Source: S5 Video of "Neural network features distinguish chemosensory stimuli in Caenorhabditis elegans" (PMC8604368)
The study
The authors record calcium activity from many head neurons at once in young adult C. elegans held still in a microfluidic olfactory chip, while chemicals are delivered to the nose, and ask how activity and the interactions between neurons relate to the stimulus.

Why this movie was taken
It is an example recording of one worm given isoamyl alcohol (label IAA), an innately attractive odorant, diluted in M9 buffer. The strain is ZIM1048 (lite-1 mutant background, msmIs4) with a GCaMP calcium indicator, brighter when calcium rises; the paper describes indicators localised to neuronal nuclei, so bright spots are expected to be nuclei. Single grey-scale panel of the head, Zeiss Airyscan, about 1.1-1.6 volumes per second, 21-minute session. The clock at bottom right is in seconds. A white square at top right marks when the stimulus is present: seven pulses of 30 s, 1 min or 3 min. Not stated for this movie: concentration (10^-5 or 10^-7 % vol/vol), projection or single plane, orientation, scale. Individual neurons are not identified.

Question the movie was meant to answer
Does the brightness of individual spots change during the session, which ones, and how does any change relate in time to the white square?

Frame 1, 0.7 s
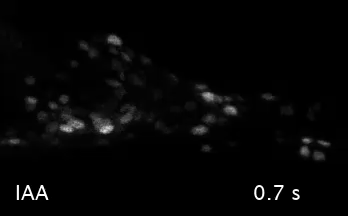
This is the head nervous system of a living worm, with its nose facing a stream that can switch between buffer and odorant. Nuclear GCaMP lets each neuron report its own calcium as a separate spot, a slightly delayed proxy for depolarisation and calcium entry. Known from other work, isoamyl alcohol is sensed mainly by the AWC ciliated neurons, which odour inhibits through cGMP signalling and odour removal activates, with other sensory neurons contributing at some concentrations. They pass the change to interneurons such as AIY and AIB, which bias forward movement, reversals and turns. Immobilised worms also generate spontaneous network activity, so a response must be separated from ongoing fluctuations by its repeated timing to the pulses. The lite-1 mutation reduces responses to the imaging light itself.

The worm is now at odour-free baseline, since no stimulus square is shown. Dozens of nuclei are resolved, crowded into ganglia around a dark, nucleus-poor area that is probably pharynx, with smaller groups along the tapering part of the head, probably toward the nose. A few neurons are much brighter than their neighbours, but one frame cannot separate high calcium from strong indicator expression or focal depth. Each neuron must therefore be judged against its own later brightness.

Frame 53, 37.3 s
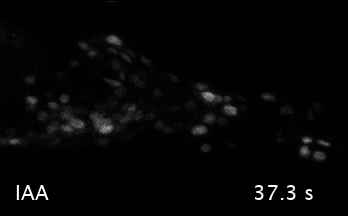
Many neurons are settling to lower calcium while the worm is still in odour-free buffer. In the crowded ganglion beside the nucleus-poor area, two neighbouring nuclei, the outer edge of the brightest cluster and one nucleus just noseward of it lose about a third to a half of their signal. Most of the loss comes within about 7-14 s, followed by a slower, flickering decline. Farther toward the nose, two bright nuclei also fall by about 15-25%, while the small group nearest the nose tip loses less than a tenth. The cells keep their positions and fall by different amounts, so uniform bleaching or movement of the head is a poor explanation, although some bleaching may contribute.

These neurons were probably active when recording began, and their nuclear GCaMP signal fell as calcium was pumped out and the indicator released it. That activity could be spontaneous, or a reaction to the imaging light coming on, since lite-1 loss does not remove every light response. Without the stimulus square, this decline cannot be an odour response; it shows how far the baseline drifts by itself.

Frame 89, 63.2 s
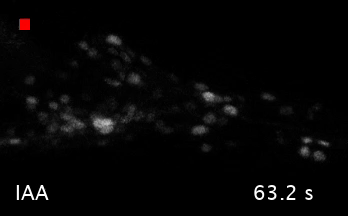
Two neurons, or small groups, raise their calcium within about 2 s of the stimulus marker appearing, the first candidates for an odour response. The middle of the brightest cluster more than doubles and a previously faint nucleus across the nucleus-poor area rises more than threefold by about 62-63 s, after a flat baseline up to the marker's first frame. At the same moment a nucleus in the neighbouring cluster, still raised since the start, loses about a third of its signal. Rises and a fall side by side, with most nuclei including those toward the nose steady, argue against a global light or focus change.

The rise fits depolarisation opening calcium channels. In other recordings isoamyl alcohol at 0.9-90 µM excites AWA and inhibits AWC (PMC6894930), so the rising cells could be an AWA pair, or interneurons released from AWC inhibition such as AIY or AIA; the falling one could be AWC-like. Position alone cannot decide. The marker differs in place and appearance from the description, so reading it as odorant is probable, and flow switching or coincident activity remains possible until later pulses repeat this.

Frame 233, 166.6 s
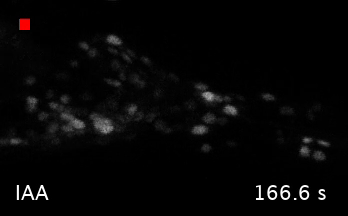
The onset response decays in two phases: both responding neurons lose most of their rise by about 80 s but keep a smaller elevation while the marker stays on, roughly a quarter in the nucleus across the nucleus-poor area and a third in the brightest cluster. Sensory adaptation or feedback inhibition probably cuts the peak down without silencing the input.

Other neurons move the opposite way. The outer, noseward edge of the brightest cluster loses about a quarter of its signal in the first 10-15 s and recovers by about 90 s, as an odour-inhibited cell such as AWC would. The nucleus in the neighbouring cluster that began falling at onset halves by 67 s and stays low, while one beside it climbs slowly by about half.

Later events have no marker edge. A small nucleus noseward of the brightest cluster loses over half its calcium at 97-105 s. Another there flashes alone at 125-129 s, then again at about 164-168 s together with one in the neighbouring cluster and, more weakly, one at the ganglion's far edge. Such joint recruitment fits a spontaneous switch in network state, perhaps involving reversal-command interneurons, but a late odour effect cannot be excluded.

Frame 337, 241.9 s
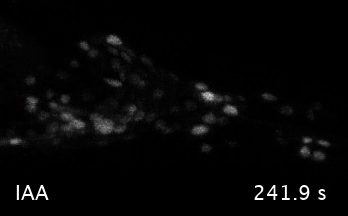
A group of neurons is switching on and off together while the marker stays on, which strengthens the reading of spontaneous network cycling. The nucleus just noseward of the brightest cluster, one in the neighbouring cluster and the lower of the pair at the ganglion's far edge lose calcium by about 175 s. They return in sequence from about 205 s, the noseward nucleus and the neighbouring-cluster one first and the far-edge one by 209 s, with a nucleus adjoining the brightest cluster and part of that cluster's outer edge. They sag near 231 s and partly recover, so the bout is still running at 241.9 s. From about 214-222 s two bright nose-side nuclei climb as well, one by about 40%, so the bout extends beyond the ganglion. A faint nucleus on the tapering edge is up at 172-183 s and 194-203 s, between bouts, and down during them.

In other immobilised worms, recurrent synapses and gap junctions drive such shared bouts, which resemble reversal commands without movement. That could be the circuit here, but the cells are unidentified and odour may influence the timing.

The marker has just gone by 241.9 s, at most about 2 s after removal, too soon to judge a response to it.

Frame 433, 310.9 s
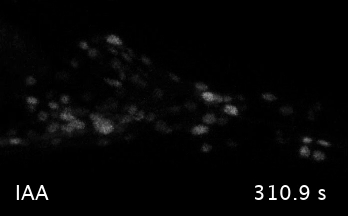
A neuron at the outer, noseward edge of the brightest cluster raises its calcium within about 2-3 s of odour leaving, a candidate off-response. It is flat up to the marker's disappearance, about 40% higher by 244-246 s and peaks near 251 s. It is the region that lost calcium at odour onset, so inhibition during odour and rebound at removal fit AWC, which other work shows peaking within about 10 s of removal (PMC3426523). A second, normally faint nucleus between the neighbouring cluster and the nucleus-poor area rises two- to threefold at 244-257 s and is back by about 260 s; it was silent in the earlier bout, so it may share this off input.

The co-active group also continues, in two short bouts at about 242-255 s and 263-276 s, then shuts down by 281-285 s, and the bright nose-side nuclei that had joined fall with it. Because the group was firing before removal, odour leaving did not start it but could prolong it, since AWC excites reversal-promoting AIB.

As the group falls, the faint nucleus on the tapering edge toward the nose brightens and stays up. Its opposite timing suggests a second network state, perhaps forward-promoting, with reciprocal inhibition as a guess.

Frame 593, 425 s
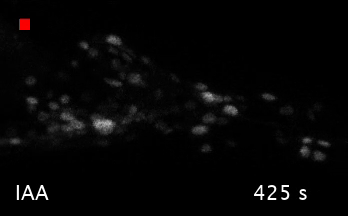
The same two neurons, or small groups, that rose with the first marker raise their calcium again within about 2 s of the second: the middle of the brightest cluster and the normally faint nucleus across the nucleus-poor area. Both are flat from 310.9 s to the last frame before the marker and clearly raised by 422-425 s, at about two and three times baseline. The cells that cycled together earlier are quiet throughout, so this is not another of those bouts. A repeated joint rise makes coincidence less likely and stimulus-evoked activity more likely, although switching of the flow could still contribute.

These could be a left-right pair of sensory neurons. AWA, which isoamyl alcohol can excite in other recordings, is a candidate, but interneurons released from AWC inhibition remain possible.

The presumed AWC-like cell at the cluster's outer edge drifts down over the gap and shows no clear fall at this onset, perhaps because it was already near its floor. One edge of the brightest cluster, beside the responding cell, dims by about a tenth, too little to call inhibition. One nose-side neuron on the tapering edge rises briefly around 350-360 s, spontaneous activity far from any marker edge.

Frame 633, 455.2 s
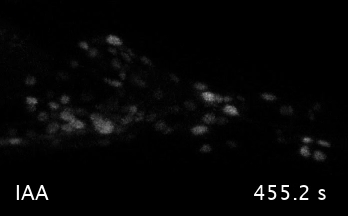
Both responding neurons pass from a sharp onset peak to a lower level that lasts until odour leaves, so they report odour presence as well as arrival. The neuron across the nucleus-poor area loses half its rise by 431 s, then holds about a quarter of it to the end of the marker. The one in the brightest cluster settles by about 440 s at nearly half its rise and holds it to 449 s. Adaptation or feedback inhibition, followed by calcium clearance, probably produces the early fall; continuing odour drive would explain the plateau. A response only to the flow switch would not explain a sustained step.

The marker disappears at about 450-451 s, a 30-s pulse. By about 454 s the neuron across the nucleus-poor area starts back to baseline, while the cell at the outer, noseward edge of the brightest cluster begins to brighten by about a quarter. This repeats its rise after the first pulse, and with the co-active group silent it cannot be a network bout. A cell that gains calcium as its neighbours lose it, each at the same odour edge, fits AWC released from inhibition beside odour-excited neurons.

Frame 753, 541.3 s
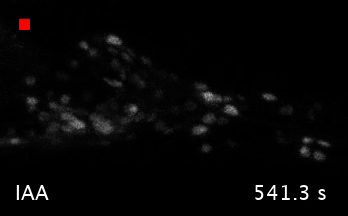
The odour-on and odour-off cells both repeat, making stimulus-evoked responses more convincing. The off cell at the outer edge of the brightest cluster peaks at about 456 s and decays over the next 20 s or so, as the on pair returns to baseline. At the third marker the pair rises again within about 2 s, then settles to a plateau held to removal, roughly a quarter of the peak rise across the nucleus-poor area and almost half in the brightest cluster, before falling back. A near-full response about a minute after the previous one suggests that adaptation recovers quickly. The off cell's rise after this pulse is small and uncertain; it had fired only a minute earlier, and other work links the AWC rebound to longer odour exposure (PMC3426523).

At 541.3 s the marker is back, but the pair is not yet raised, as expected within its delay. Instead, the nucleus noseward of the brightest cluster, one in the neighbouring cluster and a small one nearby are up. Their rise began at about 538 s, before the marker, so odour arrival did not trigger this short bout.

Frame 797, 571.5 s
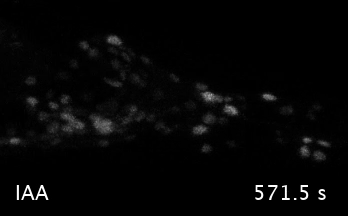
The same two neurons answer a fourth marker onset, so their absence at 541.3 s was only delay. By 544 s calcium is up in the middle of the brightest cluster and in the faint nucleus across the nucleus-poor area. Both lose most of the peak by about 556 s, then hold a plateau while the marker lasts, about a quarter and two fifths of the peak rise, again favouring rapid but incomplete adaptation.

The nucleus noseward of that cluster, its partner in the neighbouring cluster and a small nucleus nearby lose calcium at 543-548 s, just as the pair responds. Odour may have cut short a reversal-like bout, or the bout may have ended spontaneously. The faint nucleus on the tapering edge then rises from about 554 s, as after the earlier bout, together with a small one at the ganglion's outer margin, supporting opposed network states.

One nose-side neuron climbs by about 40% from 563 to 571.5 s. Its rise begins during odour, so it is not an off-response. The marker is gone at 571.5 s, too recently for the off cell to show.

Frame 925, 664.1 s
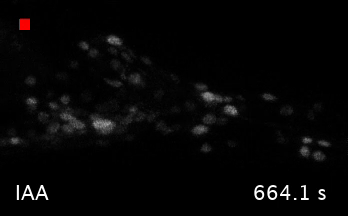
The off cell answers the end of the fourth pulse: the outer edge of the brightest cluster brightens by about a quarter at 573 s, within about 2-3 s of removal, and stays up for some 15-20 s without a full network bout. The nose-side neuron that was bright at 571.5 s fades by about 586 s and rises once more near 605 s; it began before removal, so it is probably spontaneous rather than an off-response.

A partial network state follows. The partner in the neighbouring cluster and a small nucleus beside it hold raised calcium from about 580 to 658 s, while the rest of the co-active group stays quiet. Both then fall to baseline by about 664 s, as the fifth marker comes on. This is the second time such activity ends at an odour onset, which fits odour suppressing reversal circuits, though two cases could be chance.

The same two odour-on neurons, flat since the last pulse cleared, are clearly raised at 664.1 s. Ninety seconds without odour and without a joint rise makes spontaneous firing a poor explanation. The faint nucleus on the tapering edge fades gradually after about 575 s.

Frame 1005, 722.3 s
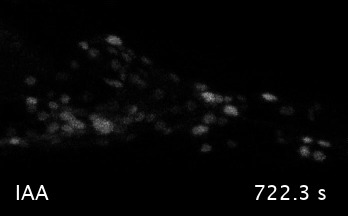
The odour-on neurons adapt early in a longer pulse but do not switch off completely. The nucleus across the nucleus-poor area loses about half its rise by 673 s and is within about a tenth of baseline by 695 s. The middle of the brightest cluster falls more quickly at first, then holds about a third of its rise through the end of the 1-min pulse. The early drop has the same time course as in shorter pulses, so the sensory circuit probably sets it, while the residual level follows the odour.

The co-active group stays silent throughout, including the two cells that fell at onset. One nose-side neuron on the tapering edge raises its calcium from about 692-695 s and peaks near 708 s, then begins to fall before removal, while nearby nuclei hold steady. It has risen before with and without odour, so slow spontaneous activity is more likely than an odour response.

The marker is gone by about 721 s. At 722.3 s no cell has clearly responded, but only a second or two has passed.

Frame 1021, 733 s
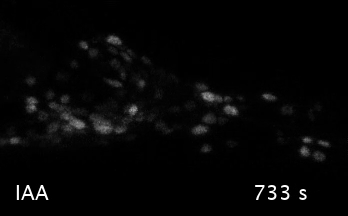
The off cell fires first and the network switches on after it. The outer, noseward edge of the brightest cluster brightens by about 30% at 725 s, within about 4-6 s of odour leaving. The partner in the neighbouring cluster and a small nucleus beside it follow at 727 s, then the nucleus noseward of the brightest cluster and the lower far-edge nucleus at 729-731 s, and a nucleus adjoining the brightest cluster by 733 s. A small nucleus across the nucleus-poor area, distinct from the odour-on one, also brightens. Meanwhile the odour-on cell in the brightest cluster drops back to baseline by 729 s, and the nose-side neuron loses calcium.

This order is what AWC released from inhibition, exciting reversal circuits through AIB, would produce. However, the off cell also fired after 30-s pulses without a full bout, and the group has started during odour, so removal probably biases a spontaneous cycle rather than commanding it.

The faint nucleus on the tapering edge dims as the group rises, supporting two opposed states, probably reversal-like and forward-like. The brightest nose-side nuclei have not changed yet.

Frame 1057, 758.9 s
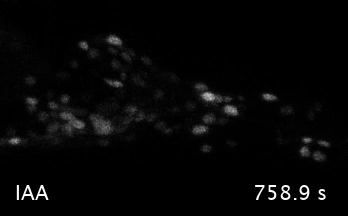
The co-active group passes through its peak, sags, rebounds and fades in odour-free buffer, so the cycle can run without odour. The network cell in the outer part of the brightest cluster peaks at about 737 s, and the lower far-edge nucleus at about 735 s. The noseward nucleus falls from 744 to 748 s, and both it and the far-edge nucleus partly recover at 752-755 s before dropping again by 758.9 s. An elongated nucleus across the nucleus-poor area rises late and stays up to the end. Two bright nose-side nuclei also climb, one by about a third, as they did in the first long bout, and stay raised as the others fall, so the bout recruits cells outside the ganglion with slower kinetics.

This staggered shutdown with a brief rebound suggests recurrent excitation losing hold as inhibition or adaptation builds, with each cell clearing calcium at its own rate.

The clean odour-on nucleus across the nucleus-poor area stays silent. The brightest cluster therefore probably holds at least three overlapping cells: one odour-on, one odour-off and one belonging to the network. The presumed opposing neuron on the tapering edge has not clearly switched on.

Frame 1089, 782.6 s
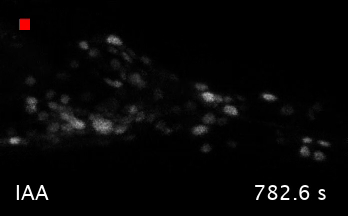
The odorant pair answers a sixth marker onset, this time while the co-active network group is also firing. The faint nucleus across the nucleus-poor area, the cleaner of the two reporters, is flat through 781 s, when the marker first appears, and almost three times brighter by 783 s. The middle of the brightest cluster rises too, but overlapping network activity may add to it.

Before this, the bout partly resumed without odour. The nucleus noseward of the brightest cluster, the one adjoining its outer edge and the lower far-edge nucleus regained calcium at about 768-774 s and fell again by 777-779 s. A nucleus on the tapering edge across the nucleus-poor area brightens weakly as they fall, perhaps a transition cell. The group restarts at about 781 s, one sample before the odour-on cells rise, so the odour-on response did not trigger it; chance overlap is more plausible. Repeated short bouts fit recurrent excitation hovering near its switching threshold. The group was silent at several other onsets.

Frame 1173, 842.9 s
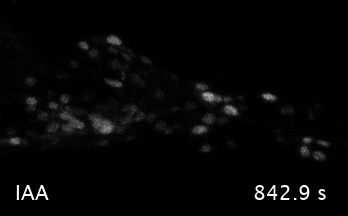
The odorant pair peaks early and then holds a lower level: the nucleus across the nucleus-poor area loses about half its rise by 792 s and is close to baseline by about 818 s, while the brightest cluster stays raised until the marker ends, although network activity may add to it there. Incomplete adaptation or feedback inhibition remains the likely brake.

The co-active group behaves differently. Its lower far-edge nucleus dips near 803 and 816 s and recovers each time, in three short bouts over the 1-min pulse, while the partner in the neighbouring cluster dips less and the bright nose-side nuclei stay raised. The network sustains itself after the onset response has mostly gone. The group drops at 841-843 s, within about 2-3 s of removal, which may be coincidence.

One nose-side neuron falls from about 807 to 829 s and recovers from 833 s. That recovery starts before odour leaves, so it is not an off-response. The off cell at the outer edge of the brightest cluster has not risen by 841-842 s.

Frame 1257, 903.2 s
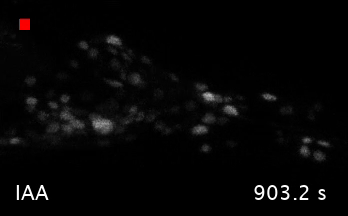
The off cell fires again, then the network restarts, and finally the odour-on pair answers a seventh onset. The outer, noseward edge of the brightest cluster brightens by about 30% at 844 s, within about 3 s of removal, while the co-active group is at its lowest. It reaches about 45% near 850 s and decays by 865 s. The group returns after it: a nucleus adjoining the cluster at 848 s, the partner in the neighbouring cluster at 850 s and the lower far-edge nucleus at 852 s, all down by about 867-872 s. A full bout has now begun within about 10 s of the end of both 1-min pulses, with the off cell leading each time, but not after the 30-s ones. This fits AWC driving reversal circuits once its rebound is strong enough, although spontaneous cycling could give the same pattern by chance.

The network is quiet from about 872 s. At 903.2 s, one to two seconds after the marker appears, the middle of the brightest cluster and the faint nucleus across the nucleus-poor area rise together, so this is odour input rather than a bout.

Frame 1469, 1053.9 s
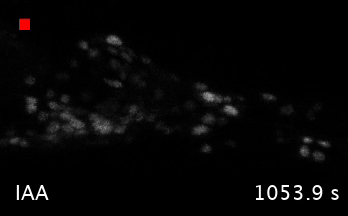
The odour-on pair adapts almost fully in this long pulse. The nucleus across the nucleus-poor area has lost over two thirds of its rise by 919 s and drifts to near baseline; the middle of the brightest cluster settles by about 923 s at a quarter to a third of its rise and declines slowly to near baseline by the end of this interval, with the marker on throughout. The off cell beside it stays at or slightly below its pre-odour level, as expected of a cell inhibited by odour.

Later activity has no marker edge to explain it. Two neighbouring nuclei between the far edge and the brightest cluster flare, one from 1025-1028 s and the other at 1030-1032 s, more than doubling; a weaker rise appears in one across the nucleus-poor area, and all have fallen by 1053.9 s. The lower far-edge nucleus climbs from 1040 s, and a nucleus adjoining the brightest cluster by 1049-1053 s, probably a new reversal-like bout. The transient may mark a handover between network states, but one sequence cannot show causation.

One nose-side neuron on the tapering edge loses calcium gradually until about 985 s while its neighbours hold steady, through slow odour-driven inhibition or spontaneous drift.

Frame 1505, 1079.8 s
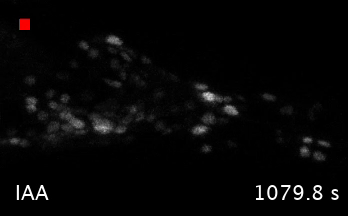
The co-active network group pauses and restarts during continuing odour, so this cycle needs no stimulus edge. The lower far-edge nucleus and the nucleus adjoining the brightest cluster lose calcium by about 1062 s. Both return by 1070 s with their partner in the neighbouring cluster and the nucleus noseward of the brightest cluster, and the network cell in the outer part of that cluster is strongly raised to 1079.8 s. Recurrent excitation probably recruits them in sequence.

During the pause other neurons fire instead. One nucleus between the far edge and the brightest cluster flares about fourfold near 1058 s and is gone by 1066 s; it lies next to the pair seen at 1030.3 s but is a different cell, since that pair stays low. A nucleus on the tapering edge across the nucleus-poor area doubles over the same seconds, and the faint one farther toward the nose is up at 1060-1068 s. Activity confined to the gap between bouts suggests an opposing or transition state, though causation is unproven.

The bright nose-side nuclei climb with the group, one by about 40%, before odour leaves, so they belong to the bout and are not showing an off-response. The odour-on nucleus across the nucleus-poor area stays low.

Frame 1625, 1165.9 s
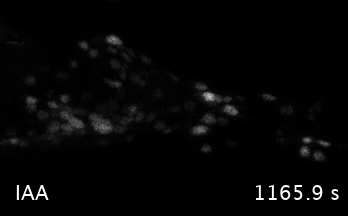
Odour leaving again excites the off cell, while a network bout already under way continues for over a minute. The outer, noseward edge of the brightest cluster brightens by about 40% at 1083 s, within about 2-3 s of removal, stays up to about 1092 s and is back to its earlier level by about 1109 s. A normally faint nucleus between the neighbouring cluster and the nucleus-poor area doubles at 1083-1103 s. Both did the same after the first 3-min pulse, where this second cell also rose most, in line with a rebound that grows with exposure, as described for AWC (PMC3426523).

The co-active group shuts down in two stages. The nucleus noseward of the brightest cluster, together with an elongated nucleus across the nucleus-poor area that joined after removal, falls between about 1120 and 1133 s. The lower far-edge nucleus, the partner in the neighbouring cluster, the one adjoining the brightest cluster and the bright nose-side nuclei last to about 1159 s and are falling by 1165.9 s. The bout began before odour left, so removal did not start it; AWC disinhibition could have prolonged it, but recurrent excitation alone may suffice.

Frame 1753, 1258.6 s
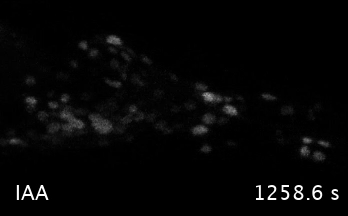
The head network stays quiet in odour-free buffer to the end of the session, with no new bout of the co-active group and no rise in the odour-responsive pair. The last bout finishes its decay by about 1172 s: the lower far-edge nucleus fades into the background and its neighbouring-cluster partner returns to baseline, as residual calcium is cleared. Other neurons, including those toward the nose, change little beyond flicker and slight dimming.

A quiet spell of nearly 90 s resembles the longer one before the second pulse, so the network can rest for long periods between bouts. The pair's silence without a marker edge supports a stimulus-evoked response, seen at all seven onsets: a sharp peak, then a lower level that in the 30-s and 1-min pulses fell when odour left. The off cell, which rose clearly after six of seven removals, is also silent now. Separate cells answering opposite edges, with a sustained level between, are hard to explain by a mechanical pulse at each flow switch, though a buffer-to-buffer control is still needed. The co-active bouts were not locked to the marker, although two began within 10 s of removal.

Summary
Nuclear GCaMP reports calcium in this worm's head neurons, and it shows odour-locked activity alongside ongoing network activity. Several neurons start high at 0.7 s and settle over tens of seconds, before any stimulus. Two neurons or small groups, one in the middle of the brightest cluster and one across the nucleus-poor area, gain calcium within about 2-4 s of every marker onset. They lose more than half of the peak within about 15-20 s, then hold a lower level that falls at odour removal in the 30-s pulses and, in the brightest cluster, the 1-min pulses, and fades almost to baseline in the 3-min ones. This suggests rapid but incomplete adaptation.

A third cell, at the outer, noseward edge of the brightest cluster, does the reverse: it loses about a quarter of its signal at the first onset and rises within about 2-6 s of odour removal (clear at 244, 454, 573, 725, 844 and 1083 s; doubtful after the third pulse). A second, fainter nucleus nearby rises mainly after the two 3-min pulses.

A separate group, including the lower far-edge nucleus, one just noseward of the brightest cluster and a partner in the neighbouring cluster, switches on and off together with and without the marker (mainly about 205-280, 727-760, 768-870 and 1066-1165 s). Some bright nose-side nuclei join with slower kinetics, and a faint one on the tapering edge tends to be active between bouts. Recurrent excitation and reversal-like commands are plausible explanations. The network is quiet from about 1172 s to the end.

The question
Largely answered. Brightness changes in a subset of spots, in three patterns: odour-on, odour-off and network-linked. The on pair rises at all seven onsets; the off cell rises at six of seven removals. The group is not consistently locked to the marker. The marker is on at about 60-240, 420-450, 480-510, 540-570, 660-720, 780-840 and 900-1080 s, which matches the described 30-s, 1-min and 3-min pulses, so it almost certainly marks stimulus despite its different appearance. In other work isoamyl alcohol excites AWA and inhibits AWC (PMC6894930), with AWC rebounding at removal (PMC3426523), so AWA-like on cells and an AWC-like off cell are good candidates, but identities are not shown. The brightest cluster mixes on, off and network cells, so the nucleus across the nucleus-poor area is the cleanest reporter.

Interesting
1. On and off cells lie side by side and answer opposite edges. This could be AWA and AWC splitting the signal into arrival and departure. I am confident of the timing, not the identities. Identify the cells with NeuroPAL, add buffer-to-buffer switches, and test synaptic-release mutants (unc-13) to separate sensory adaptation from circuit feedback.

2. After both 1-min pulses the off cell rises first and a network bout follows within about 10 s; after 30-s pulses the off cell fires without a prompt full bout. Longer odour may produce a stronger drive to reversal circuits. Confidence is low: there are few pulses, and the bouts around both 3-min removals began before odour left. Test many randomised durations, with AWC silenced.

3. One nucleus in the neighbouring cluster halves its signal within about 7 s of the first odour onset and never recovers, while one beside it climbs slowly through that pulse. This may be a lasting change of state set by the first exposure, but it happened once and could be chance. Repeat with a longer baseline and a sham first pulse.

